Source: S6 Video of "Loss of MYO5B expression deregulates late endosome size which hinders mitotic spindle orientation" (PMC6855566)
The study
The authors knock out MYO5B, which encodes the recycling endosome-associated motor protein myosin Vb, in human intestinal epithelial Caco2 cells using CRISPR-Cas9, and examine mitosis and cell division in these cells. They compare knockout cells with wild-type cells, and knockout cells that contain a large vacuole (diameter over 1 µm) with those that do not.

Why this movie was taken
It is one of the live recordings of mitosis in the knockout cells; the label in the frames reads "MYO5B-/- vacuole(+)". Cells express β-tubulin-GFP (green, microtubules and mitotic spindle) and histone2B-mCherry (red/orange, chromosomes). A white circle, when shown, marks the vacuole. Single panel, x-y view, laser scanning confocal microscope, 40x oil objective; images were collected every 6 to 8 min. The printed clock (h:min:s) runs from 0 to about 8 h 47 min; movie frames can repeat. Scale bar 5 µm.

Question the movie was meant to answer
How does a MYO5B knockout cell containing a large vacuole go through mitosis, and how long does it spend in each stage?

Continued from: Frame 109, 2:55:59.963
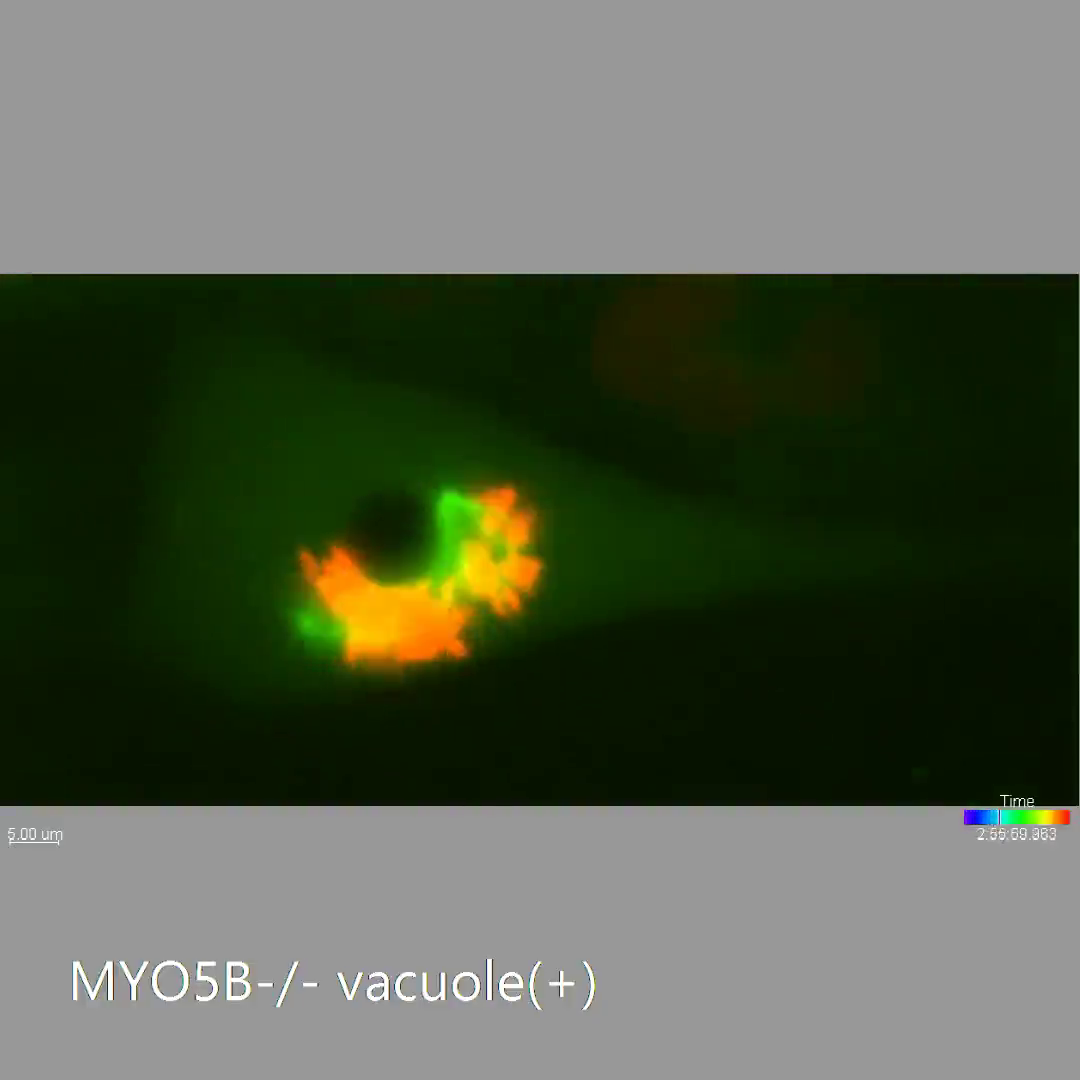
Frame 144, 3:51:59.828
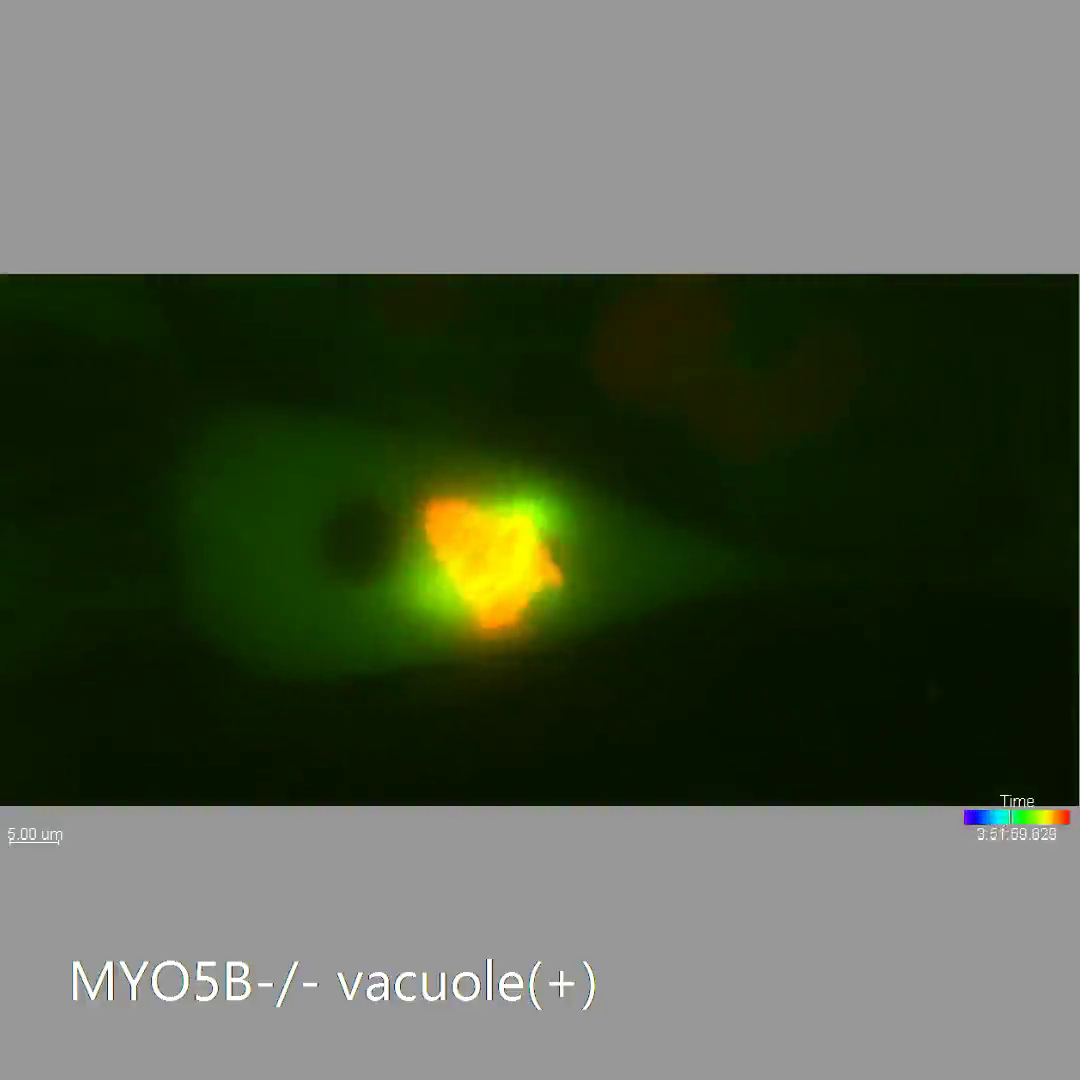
The cell is finally gathering its chromosomes into one compact mass on a more bipolar spindle, so the vacuole probably slowed alignment without blocking it permanently. The outlying group draws in during the first half hour and has merged by about 3:28. A third β-tubulin-GFP focus is clearest around 3:12, on the far side of the chromosomes from the vacuole, leaves a remnant at 3:20 and is gone by 3:28. This strengthens the case for a temporary extra pole, later clustered with another by motors such as HSET, although spindle tilt could also explain it.

The probable poles now flank the chromosomes about 12–13 µm apart, down from about 19 µm, and their axis no longer cuts the vacuole. Chromosomes and spindle have moved off its surface toward the tapered end of the cell, while the vacuole looks smaller, about 8–9 µm, and fainter, perhaps partly out of focus. The histone2B-mCherry mass is still thick and ragged, suggesting late prometaphase or an imperfect metaphase plate. With no anaphase some 88–96 minutes after probable envelope breakdown, the spindle checkpoint is probably still active.

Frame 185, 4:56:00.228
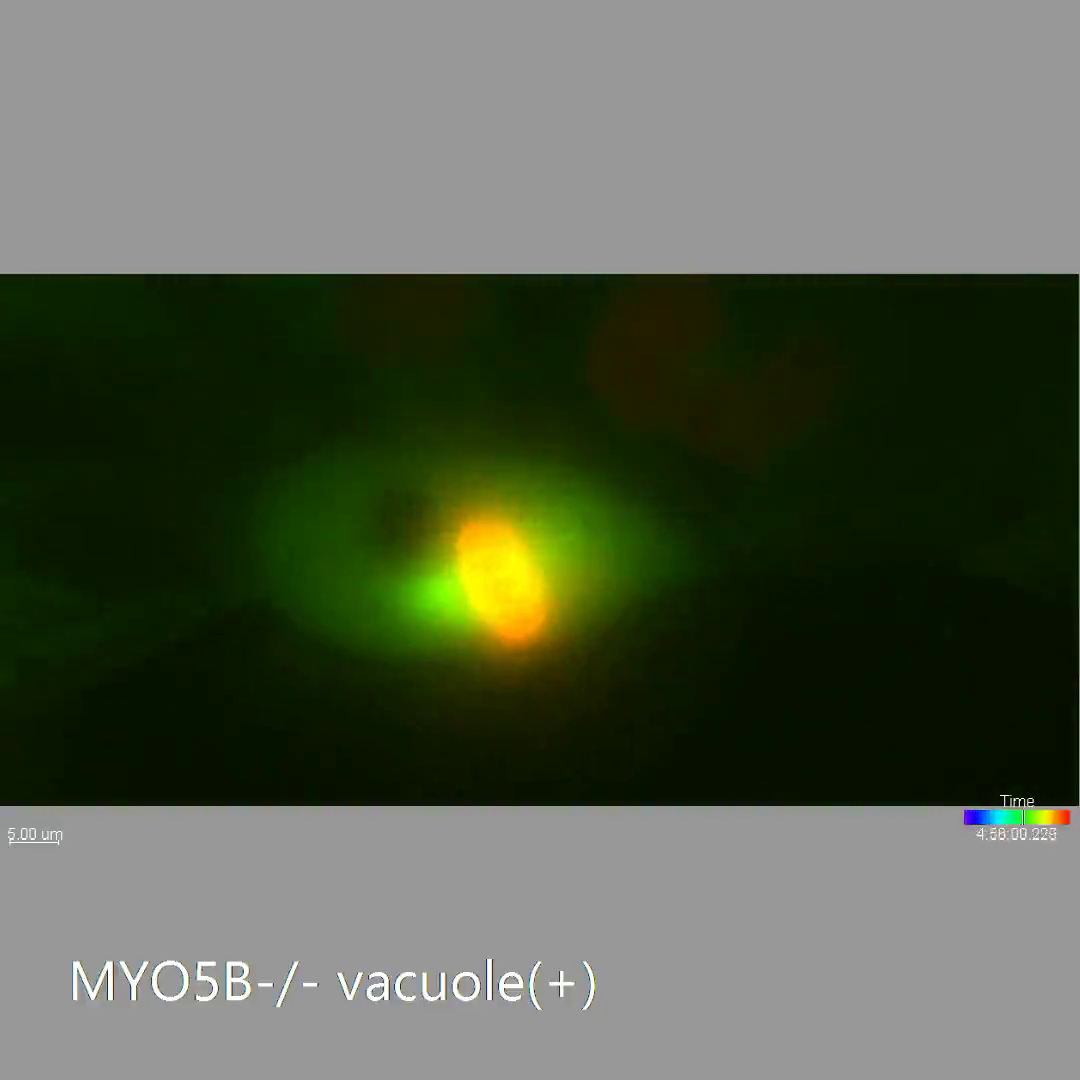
The cell has built a bipolar spindle with a plate-like chromosome mass, but single chromosomes keep leaving it and anaphase does not start. By 4:16 the histone2B-mCherry mass is about 13 by 8 µm and lies between two β-tubulin-GFP poles; by 4:56 it is a smooth oval about 12–13 by 7 µm. In between, alignment is not stable: a small chromosome group sits at the pole away from the vacuole at about 4:00–4:08, a faint piece lies beside the plate on that side at 4:24, a protrusion points toward the vacuole-side pole at about 4:32, and another small piece lies near the far pole at about 4:40. None is visible at 4:48 or 4:56, so the cell has probably reached metaphase.

Such pole-proximal chromosomes probably have missing or incorrect kinetochore attachments. Even a few can sustain Mad2-dependent checkpoint signalling and restrain APC/C-Cdc20, which would explain the wait, now some 152–160 minutes after probable envelope breakdown.

The far pole is now diffuse, so spindle tilt or focus could hide a straggler. The cell also shortens, mainly because its vacuole-side end draws in by about 7 µm, suggesting late rounding, which brings the fainter vacuole closer to the plate again.

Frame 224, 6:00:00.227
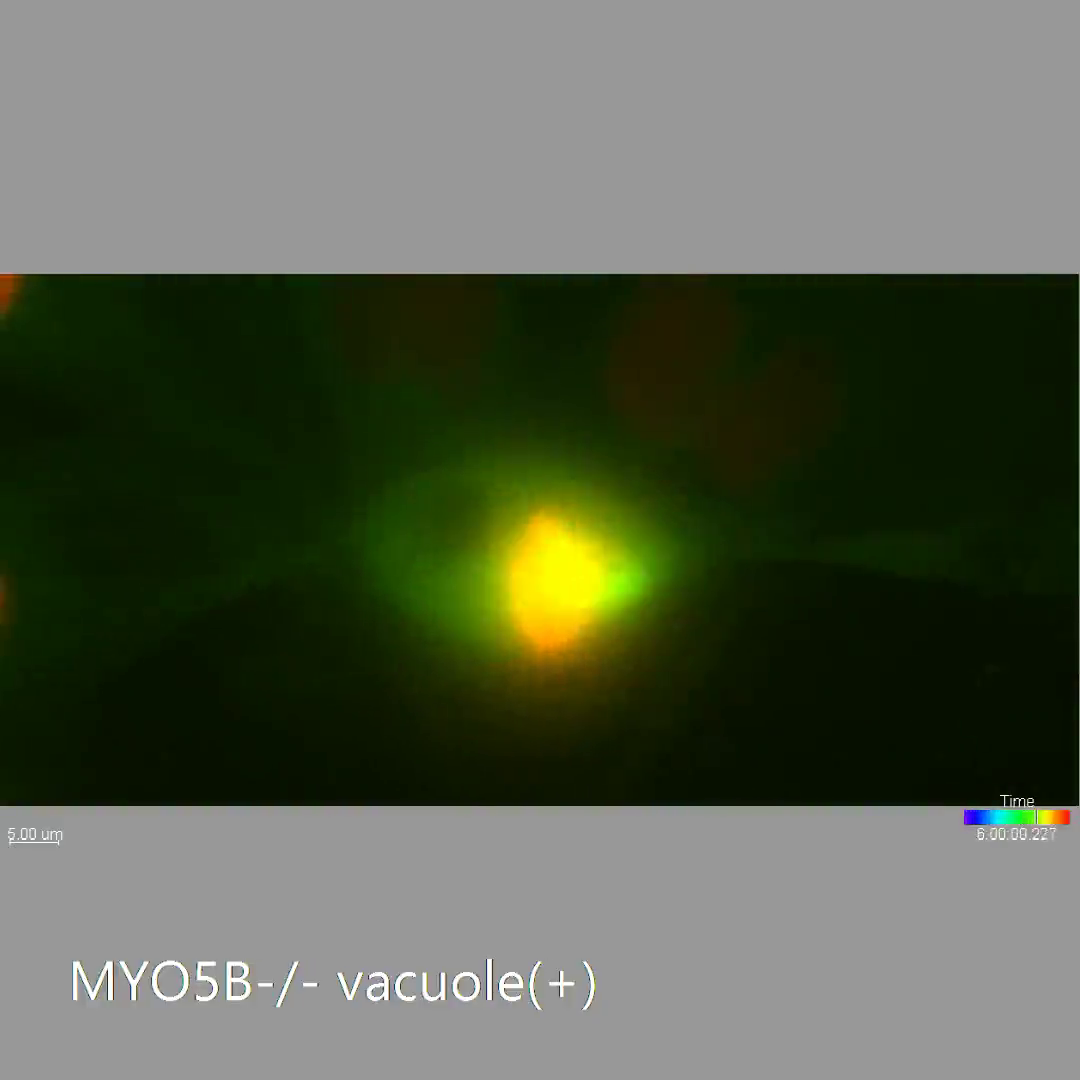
The cell is still arrested before anaphase, now 216–224 minutes after probable envelope breakdown. Its histone2B-mCherry mass stays single and condensed, with no separating sister sets or cleavage furrow, so APC/C-Cdc20 is probably still restrained.

The spindle seems to be rocking rather than dividing. The β-tubulin-GFP pole on the vacuole side draws in against the chromosomes and is lost behind or within them by about 5:44, while tubulin signal overlaps the chromosomes more. At 5:52 weak tubulin lies on both flanks, and by 6:00 a bright pole stands on the opposite side instead. Both poles have probably existed throughout, each coming into the section in turn. Dynein pulling astral microtubules at the cortex could tilt the spindle this way, although spindle shortening or a focus shift could also contribute.

The plate broadens from about 7 to 9 µm, which fits tilting, but chromosomes slipping out of alignment would look similar. Meanwhile the cell shortens from about 43 to 37 µm, supporting late rounding. The vacuole persists as a faint shadow beside the chromosomes, so it is no longer clearly blocking the spindle axis in this section.

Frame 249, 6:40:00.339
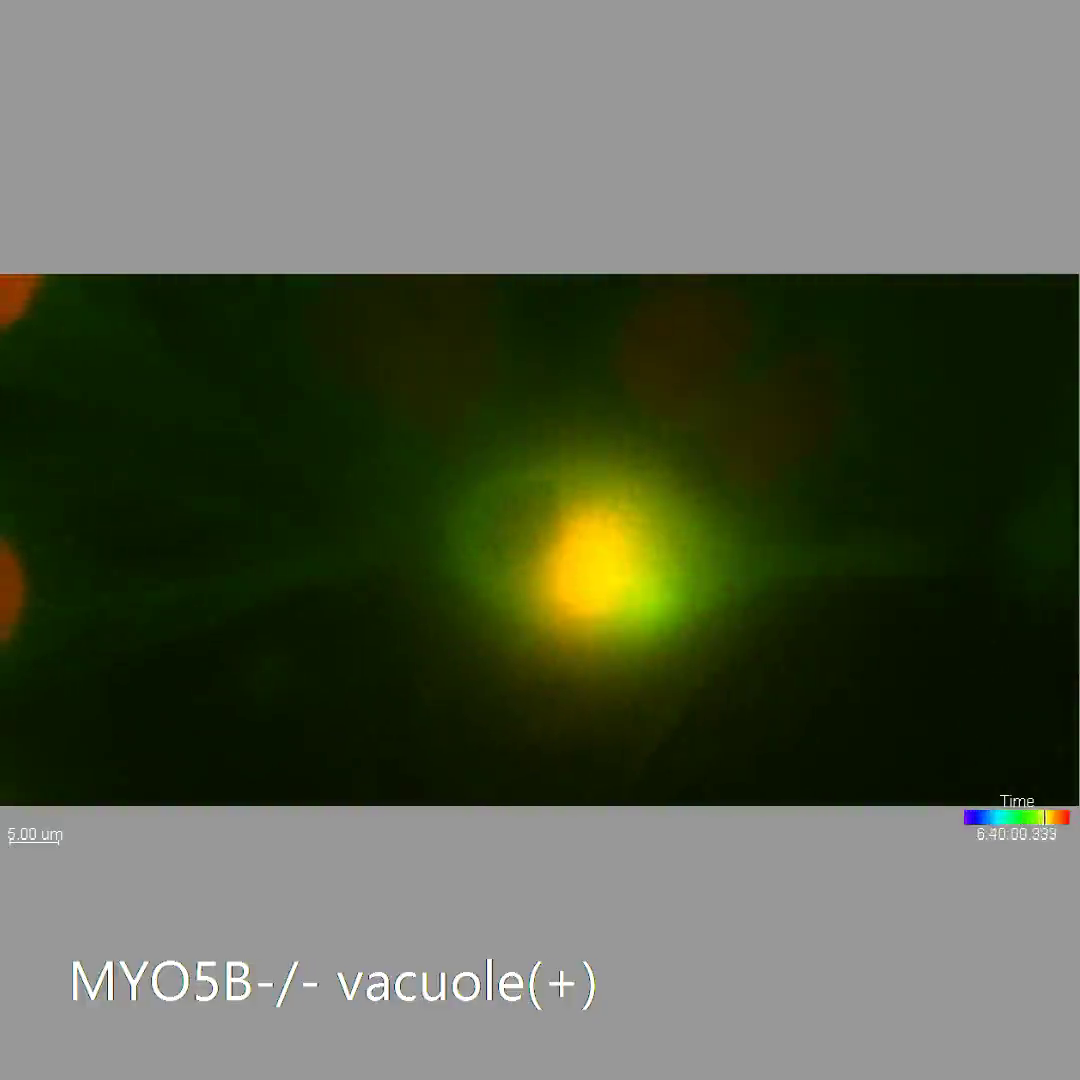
The cell remains held in mitosis without anaphase, now 256–264 minutes after probable envelope breakdown. Its histone2B-mCherry chromosomes stay as one condensed mass, with no separating sister sets or furrow, so the checkpoint probably still restrains APC/C-Cdc20.

The spindle keeps turning. The visible β-tubulin-GFP pole stays tight until about 6:16 as it swings toward the flank facing away from the neighbouring nuclei, then becomes broad and dim from about 6:24. The chromosomes dim at the same time and partly recover by 6:40, while their overall outline stays nearly the same size, about 14 by 12 µm, so the set is blurred rather than compacted. Tilting out of the section could explain both changes, and cell rounding could lift the spindle from focus. Loss of pole focusing after the long arrest is possible, but with only one pole clear, bipolarity cannot be judged.

The cell's vacuole-side edge draws in by about 7 µm, bringing the faint vacuole close against the chromosomes again. That renewed crowding might hinder spindle positioning, but the movie does not show that it causes the arrest.

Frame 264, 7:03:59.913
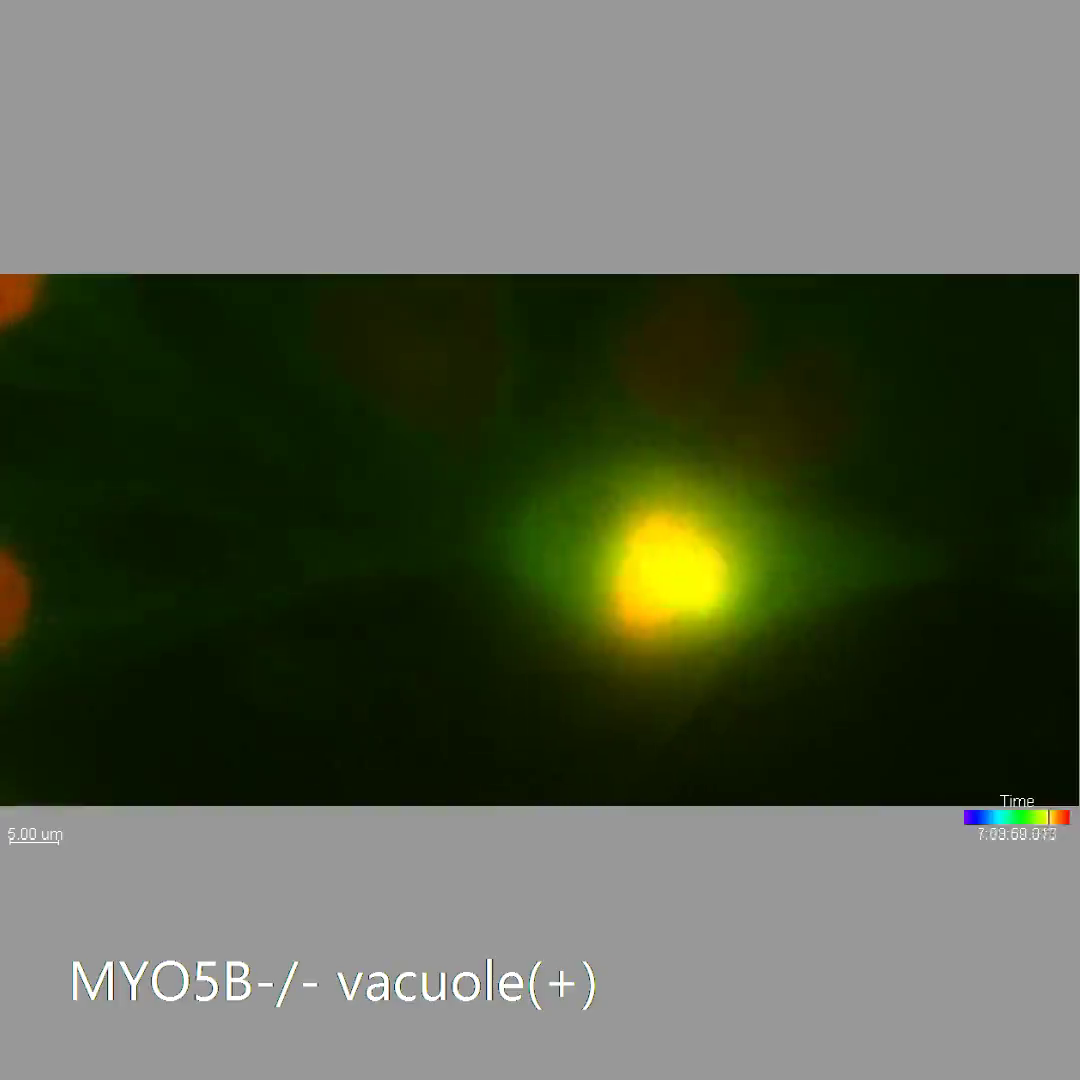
The cell is still arrested without anaphase, now 280–288 minutes after probable envelope breakdown, and its spindle keeps reorienting. The β-tubulin-GFP pole is compact again by 6:48, so its earlier blurring was more likely tilt or focus than lasting loss of pole integrity. It then moves in against the chromosomes, and by 7:04 the tubulin signal overlaps them with no separate pole visible. The spindle may now be seen nearly end-on, with a pole above or below the chromosomes, although spindle shortening or collapse would look similar.

The histone2B-mCherry mass widens from about 9 to 11 µm, which fits a plate turning its face into view, but loosening alignment is also possible. It remains one mass, with no separated sister sets or furrow.

The chromosomes move about 7 µm away from the vacuole side and the trailing cell edge follows by the same distance, while neighbouring nuclei move only about 1 µm. Cytoplasm also fills out the thin tapered tail ahead of them, so the cell is shifting along its remaining attachment and is not simply becoming rounder. The vacuole becomes too indistinct to judge whether it still crowds the spindle.

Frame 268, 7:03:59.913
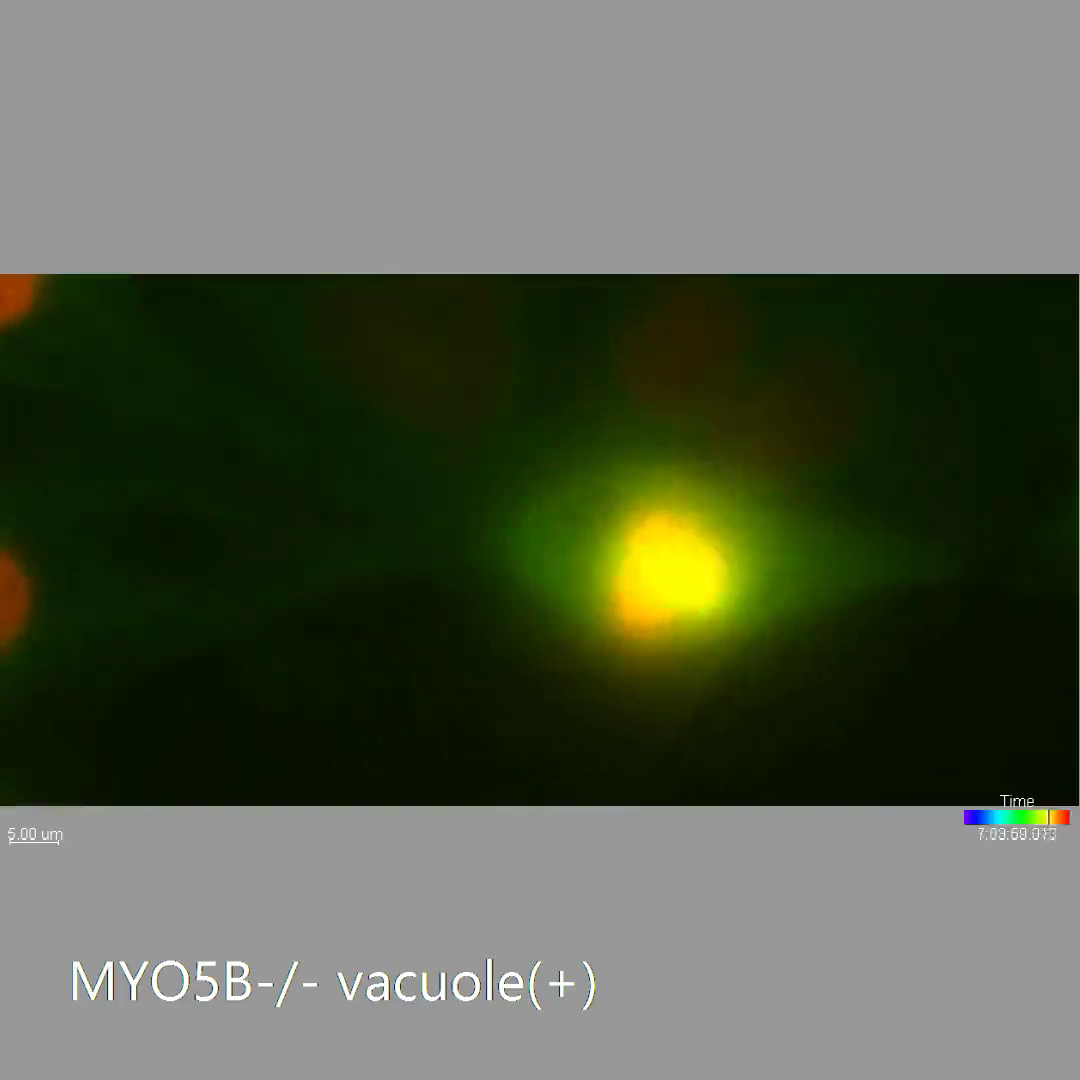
The cell shows no new biology here: the printed clock stays at 7:04, so this is the same time point shown again, and the arrest remains 280–288 minutes after probable envelope breakdown. Its histone2B-mCherry chromosomes are still one condensed mass, overlapped off-centre by β-tubulin-GFP, with no separated sister sets or furrow.

The repeat cannot tell whether the spindle is being viewed nearly end-on or has shortened or collapsed, because both readings rest on a single acquisition. A pole reappearing beside the chromosomes would favour a tilted, intact spindle. Two histone masses moving apart would show that APC/C-Cdc20 had released the sister chromatids, whereas decondensation of a single mass without a furrow would suggest mitotic slippage, in which cyclin B slowly falls despite an active checkpoint.

